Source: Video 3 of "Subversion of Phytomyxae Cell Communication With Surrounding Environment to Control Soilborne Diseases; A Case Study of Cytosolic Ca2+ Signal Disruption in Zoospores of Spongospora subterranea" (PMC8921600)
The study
The authors expose zoospores of Spongospora subterranea, the soilborne pathogen that causes powdery scab of potato, to compounds that interfere with Ca2+ signalling, and examine swimming, chemotaxis, root attachment and root infection.

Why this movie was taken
It is probably one of three control recordings, with zoospores kept 10 min in deionized water without any Ca2+ antagonist. A single field is filmed in phase contrast at 400x through a light microscope, in a chamber about 0.18 mm deep; there is no fluorescent marker. One zoospore was brought into focus for each recording. Zoospores are spherical to ovoid, about 4.8 µm across, with one short and one long flagellum. Recording was at 59.94 frames per second; videos were standardized to 30 s for tracking, but the real time span of this file is not confirmed. No clock or scale bar is visible in the frames supplied.

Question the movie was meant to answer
How do zoospores move in plain water, in path, speed and direction, as a reference for treated zoospores?

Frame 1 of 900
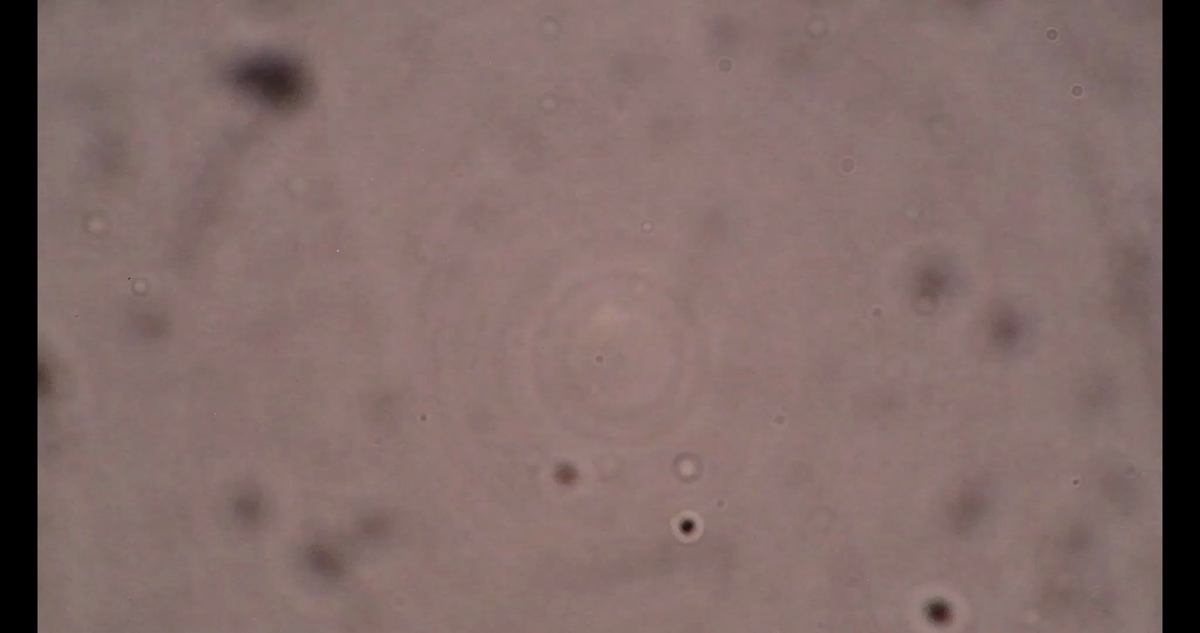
Zoospores of Spongospora subterranea are wall-less, single-celled swimmers that carry the pathogen through soil water from resting spores to potato roots. Each is driven by two unequal flagella, whose dynein motors slide microtubules using ATP. In other flagellated cells, Ca2+ entering the flagellum changes the beat and so steers the cell; whether Ca2+ does the same here is what the antagonist treatments ask. This recording is probably the water control: with no root exudate or inhibitor added, it should show the zoospores' own path, speed and turning. Fuel matters too, because zoospores of such parasites generally swim on stored reserves before they must reach a host.

At this moment the suspension holds scattered bodies at many depths. A compact, phase-dense round body with a crisp bright halo, below the centre of the field, lies in focus and is a good candidate for the zoospore to be followed; a similar one sits near the lower edge. Most other bodies are blurred, as expected in a chamber far deeper than one cell, and could be zoospores, cysts or spore debris. No flagella are resolved, so a single frame cannot tell which cells are swimming. Displacement in later frames will separate self-propelled zoospores from drifting or settled particles.

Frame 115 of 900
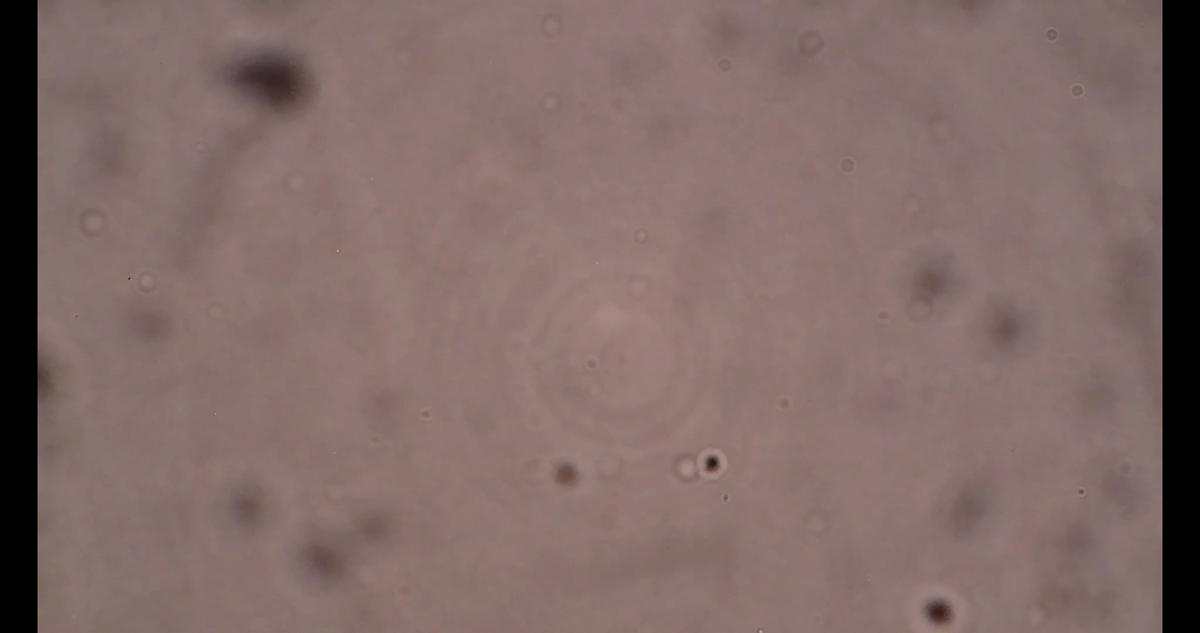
The in-focus body is a live zoospore, and it is swimming in tight counterclockwise loops rather than travelling. It passes below, right, above and left of a common centre, completing about two and a half turns at roughly 46 video frames each, while its net displacement stays within a few cell diameters. The loop is roughly three cell widths across, and the cell stays dark and sharp all the way round, so the circling is nearly flat in the focal plane.

Nearby bodies, including the similar one near the lower edge, hold their positions, so flow is not carrying the zoospore; that lower body may be a cyst or a settled, inactive cell. Small particles only jitter and creep, as Brownian motion or slow drift would produce.

A persistent turn implies steady, asymmetric thrust, probably from the unequal flagella. Drag near a chamber surface could also curve the path, and a partly tethered or impaired flagellum is not excluded. With no exudate gradient added, nothing obvious would direct the cell onward.

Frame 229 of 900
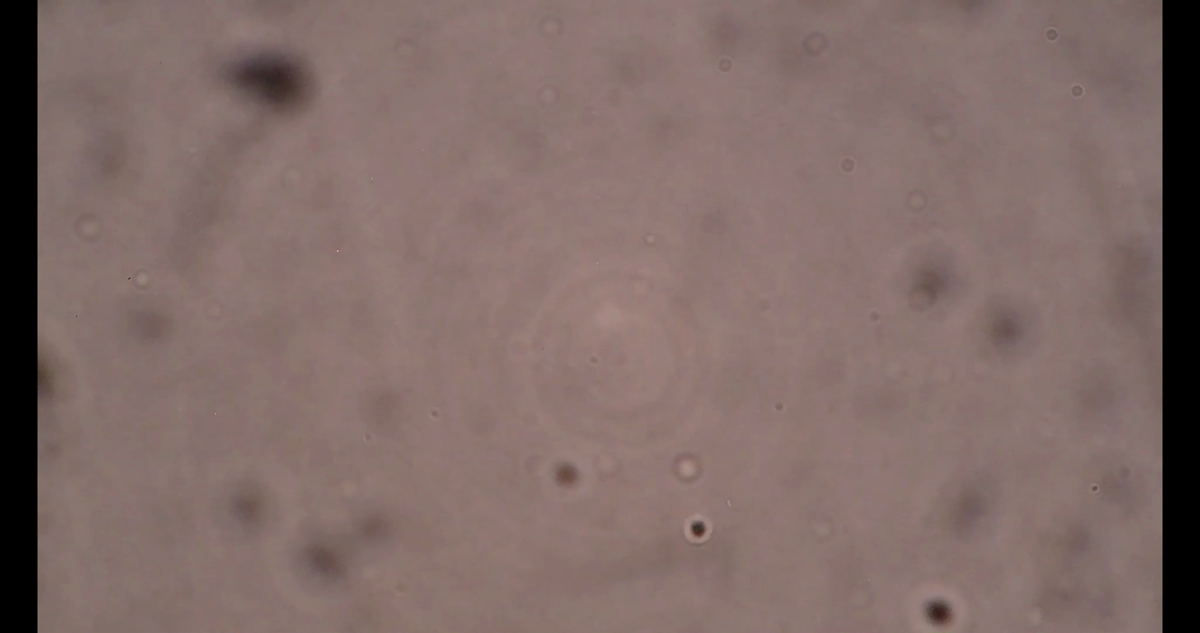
The zoospore makes about two and a half more counterclockwise turns around almost the same point, at roughly 44 video frames each, so its thrust and turning bias have both persisted and it has gained almost no ground. It does not reverse or run straight. It does slow briefly, most clearly near frame 190 at the bottom of the loop, where its advance nearly stops for about four frames before it resumes on the same arc. Small particles still move during the check, so a momentary drop in flagellar thrust is likelier than a frozen picture.

The cell now turns light-centred each time it swims down the left side of the loop and dark again on the right. The orbit has therefore probably tilted slightly, or the body changes its aspect as it turns; "nearly flat" still holds approximately.

A pale, stationary body on the rim is overlapped by the passing zoospore and remains in place afterwards, so it probably lies at another depth. No anchor is visible at the loop's centre, but an unseen flagellar attachment remains possible. Neighbouring bodies stay put.

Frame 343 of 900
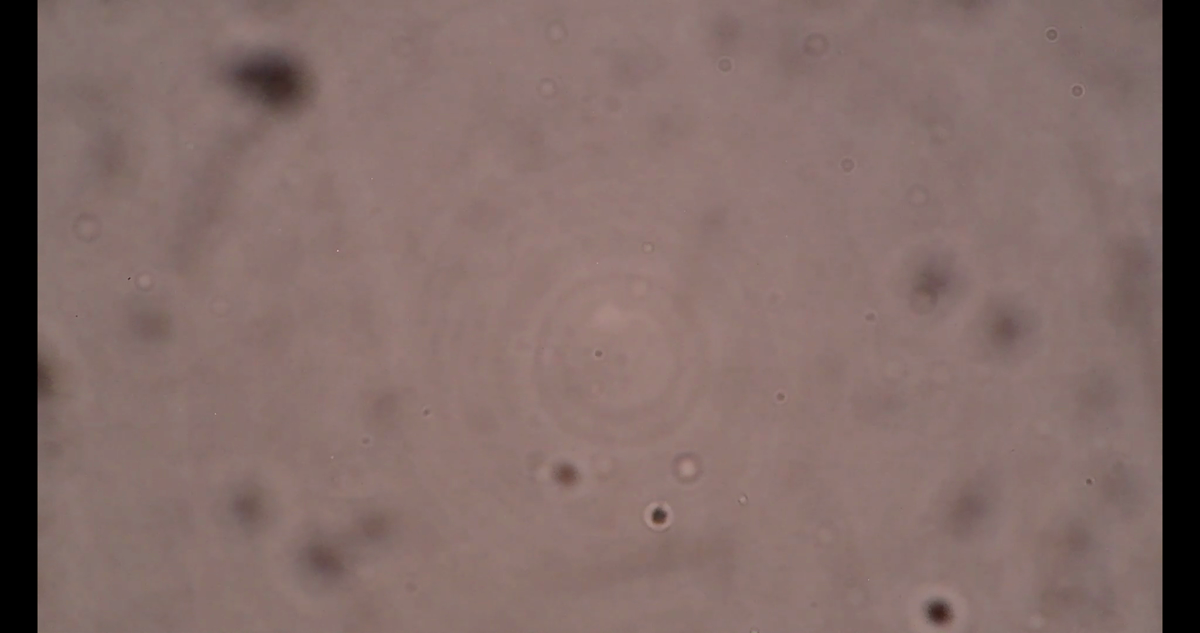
The zoospore keeps swimming the same small loop counterclockwise and slightly faster: it makes about 2.8 turns at roughly 40 video frames each, compared with 44-46 before, and its path speed rises by about 15%. Sustained flagellar beating would give this steady circling, and no slowing interrupts it here. The loop as a whole slides left by about two-thirds of a body width, so the cell ends on the lower left, farther out than before, without any break in its turn.

The light centre seen on the left side fades over these turns and the cell becomes almost uniformly dark round the loop, so the orbit has probably flattened or the body has changed its attitude.

The pale body on the rim is passed over repeatedly and does not shift, which strengthens the case that it lies at another depth and is not a collision obstacle or an anchor. Neighbouring bodies still hold their places. The zoospore stays compact, with no sign of encystment. Its stored fuel is evidently still sufficient, but without straight runs this circling alone would explore very little water in search of a root.

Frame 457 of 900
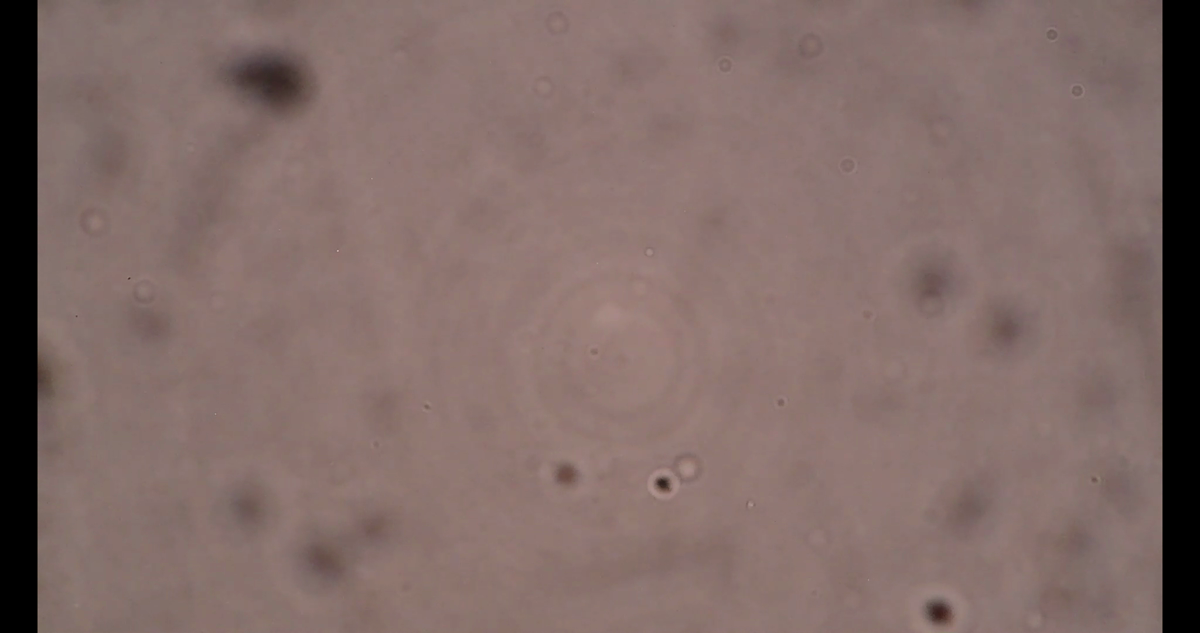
The zoospore is still circling counterclockwise around one spot, with about 2.8 more turns at roughly 40 video frames each, so its flagella are probably beating with a stable, asymmetric rhythm. Samples taken slightly less than half a turn apart make it seem to alternate between left and right, but the swimming itself is one continuous turn. A short check interrupts it near frame 439 on the right side, where the cell slows for a few frames and then resumes its pace.

On a loop about three cell widths across, this rate corresponds to roughly 35 µm/s if the file plays at 30 frames/s, and twice that at the recorded rate. The zoospore is therefore energetic but confined.

The body stays almost equally dark on all sides throughout this stretch, so any orbital tilt is small for now. It remains compact, with no reversal, straight run or net escape; the loop only wanders by a fraction of a body width.

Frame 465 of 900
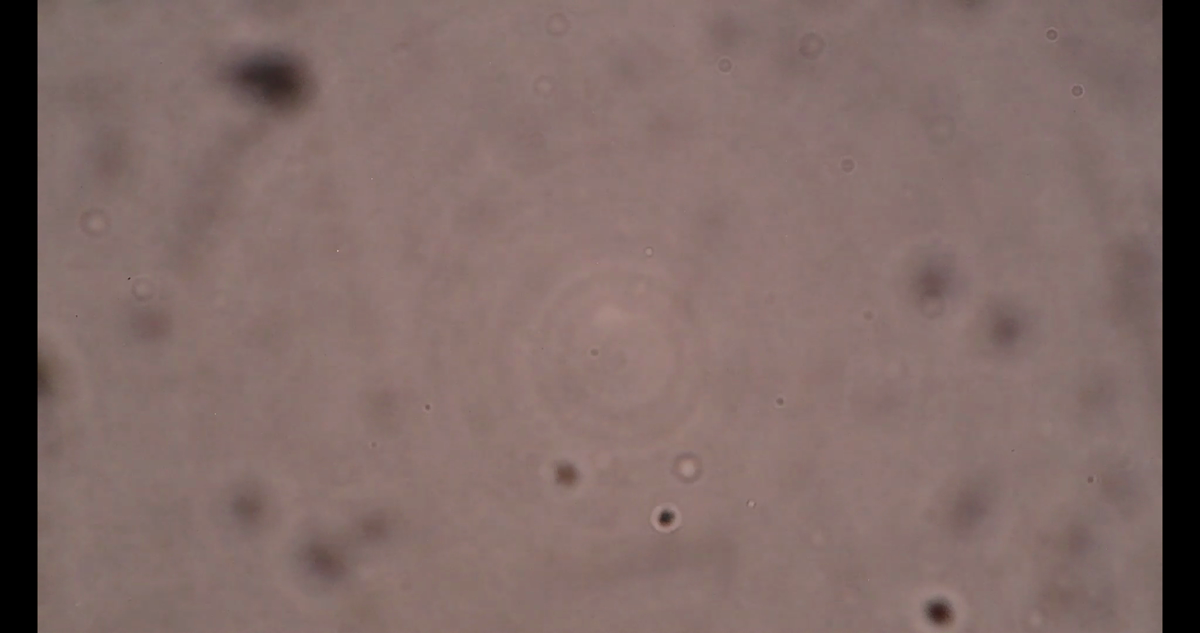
The zoospore is seen turning through part of a single loop, and its closely spaced positions show the counterclockwise motion directly. The cell slides away from the pale body on the upper left and passes down the left side to the lower left, a smooth arc of about one-fifth of a turn in eight video frames. At that pace a loop takes about 40 frames, matching the preceding turns and leaving no room for hidden extra turns between samples.

For a body about 4.8 µm wide, this means roughly 35 µm/s if the file plays at 30 frames/s, or 70 µm/s at the recorded rate. The sustained curvature fits steady but unequal flagellar thrust, although drag from a nearby surface could produce it too; in other microswimmers, a wall can impose a rotation sense. The still-crisp body suggests it remains in one plane. The pale body and other neighbours stay put, again arguing against flow.

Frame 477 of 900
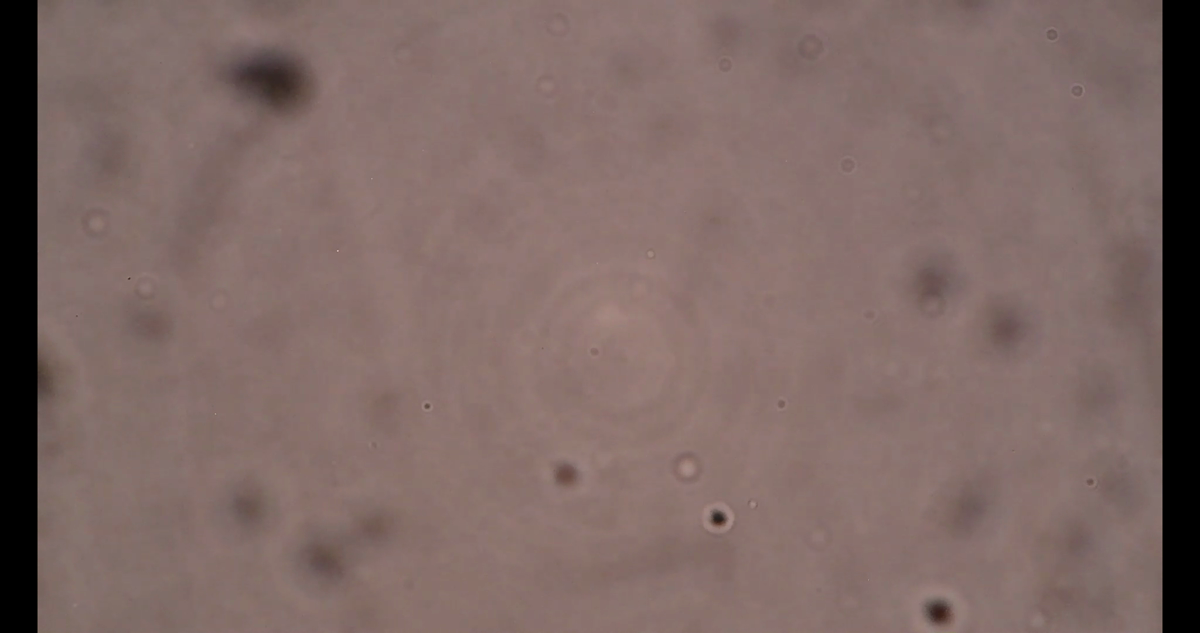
The zoospore carries its counterclockwise turn through the bottom of the loop, showing that thrust and turning continue together. It runs from the lower left, along the bottom, and begins climbing on the lower right, covering nearly a third of a turn in 12 video frames. That pace would complete a loop in about 38 frames, within the uncertainty of measuring a short arc.

The advance is steady: one early step looks shorter only because about every fifth frame of the file is a near-repeat of the one before, so it is not evidence of a weaker beat. At such small scales viscosity stops a cell almost at once when thrust ends, so the continued advance means the flagella are still working.

The body stays sharp across the bottom, consistent with a shallow orbit. Its neighbours remain in place, so flow still does not explain the curved path.

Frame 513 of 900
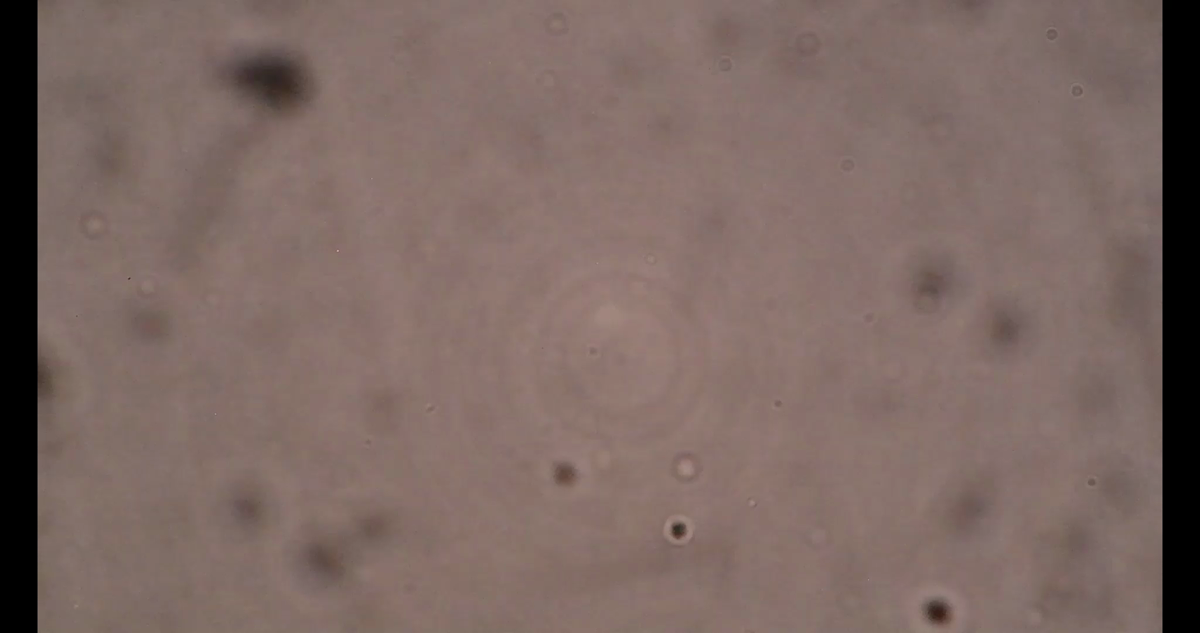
The zoospore completes about three-quarters of another counterclockwise loop, so its thrust and turning bias both hold. From the lower right it climbs the right side, crosses the top over the pale body, descends on the left and ends near the bottom. It stays at nearly the same radius from the same centre.

Progress is uneven at first. The cell advances only about 15° over the first six frames, then roughly 45–60° per six frames. The picture keeps refreshing while the cell lags, and the gap is longer than the file's regular repeated frames, so a brief drop in flagellar thrust is the likelier reading. Including the slow step, a loop would take about 47 frames; without it, about 42.

The quick recovery onto the same arc, with no new heading, suggests the turn is built into the beat geometry or imposed by a nearby surface, rather than being a steering response. In Phytophthora zoospores, by contrast, a drop in speed goes with a change of direction (PMC9068220). An unseen tether would also keep the radius constant. The pale body again stays put.

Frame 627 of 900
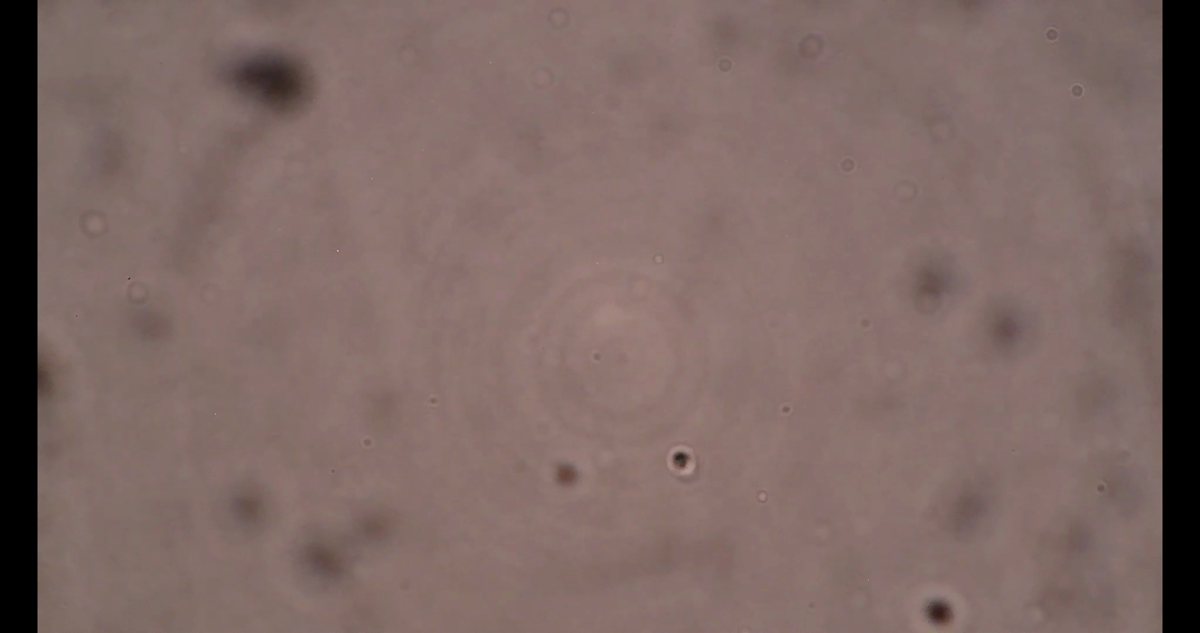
The zoospore makes a little over two and a half more counterclockwise loops, so it still spends flagellar power on turning rather than travelling. It swims roughly 27 body widths of path, about 130 µm, yet ends only on the opposite side of the loop, at the upper left over the pale body. The average is about 43 frames per loop.

Two brief checks account for the longer average. The cell slows near frame 540 on the upper left and again near frame 622 at the top, where its advance almost stops and then recovers within about ten frames. The picture keeps changing meanwhile, so these are probably short dips in thrust rather than a video fault, and neither ends in a stop or a reversal.

The loop's centre shifts upward by over half a body width in this interval, so the orbit wanders slightly and is not rigidly fixed to a point. The cell also becomes lighter-centred again on the left side, as if the orbit were starting to tilt. Larger neighbours stay put, so drift cannot produce the orbit; balanced circular swimming, perhaps near a surface, still fits, and a loose tether remains possible.

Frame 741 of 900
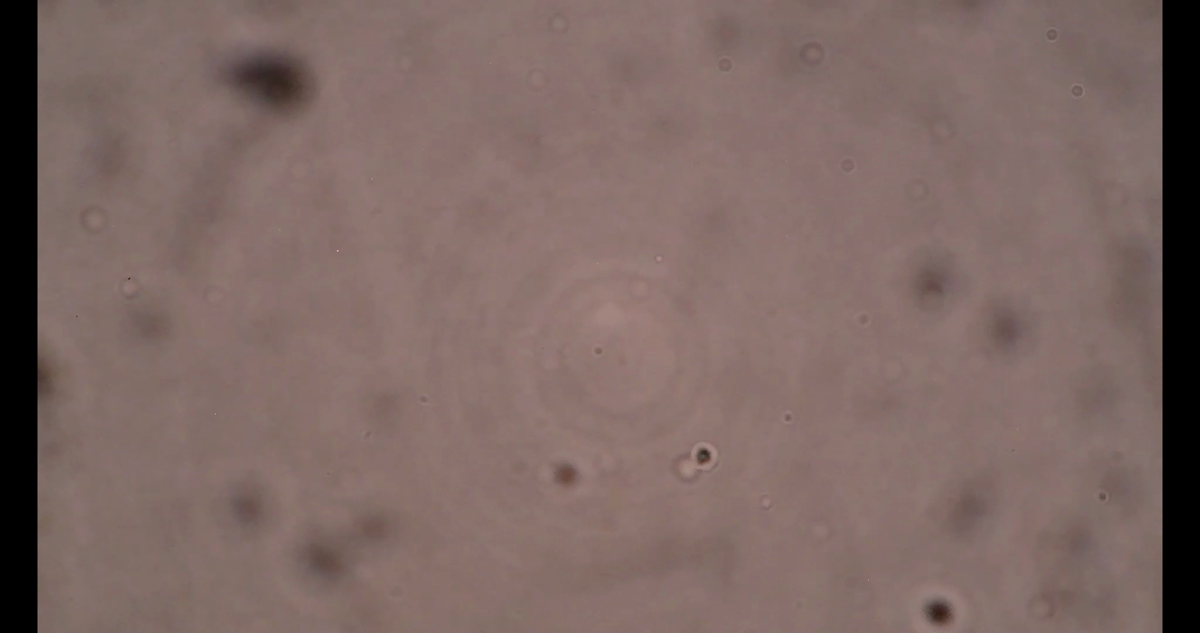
The zoospore makes nearly three more counterclockwise loops around the same spot, so its flagella are still delivering steady power with an unchanged turning bias. It finishes at the upper right, just past the pale body. A loop now averages about 40 frames, compared with 43 before.

The earlier dips in advance do not recur, which argues against progressive fatigue. What changes is the cell's appearance: on every turn it becomes light-centred over the top and down the left, then dark on the right, and the contrast grows from one turn to the next. The cell therefore probably rises and sinks more within each turn as the orbit tilts, or shows different faces of its body. It stays compact, with no sign of encystment.

It has swum roughly 130 µm without leaving a patch a few cells wide. If this is the water control, the confinement occurred without a Ca2+ antagonist, so tight circling alone cannot be taken as a drug effect. One cell cannot say how common it is.

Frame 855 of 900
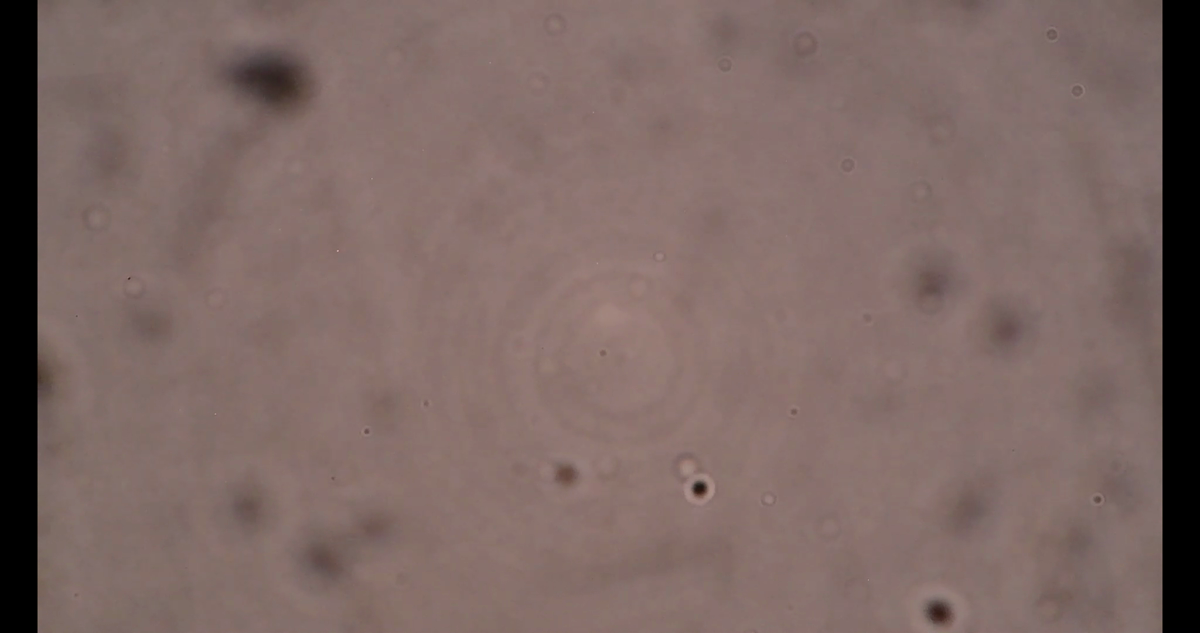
The zoospore is still circling, about 2.8 more counterclockwise turns at roughly 41 frames each, but its orbit has become a narrow ellipse as viewed. Early in the interval the loop is about 2.7 body widths across from side to side; by the end it is under two. Its height is unchanged at just over three body widths, and the cell still passes over the pale body at the top.

A real shrinkage should narrow the loop in every direction. Narrowing along one axis, at an unchanged turning rate, instead fits a circle tilting steeply out of the focal plane. The optics agree: the cell is strongly light-centred with a smaller halo on the left and dark with a broad halo on the right, while neighbours keep their focus, so it probably changes depth within each turn. The modest fall in apparent speed, about a fifth, is what foreshortening would give and does not require weaker thrust.

A rigid, flat orbit is now unlikely. The cell remains round and keeps moving, so encystment is not evident.

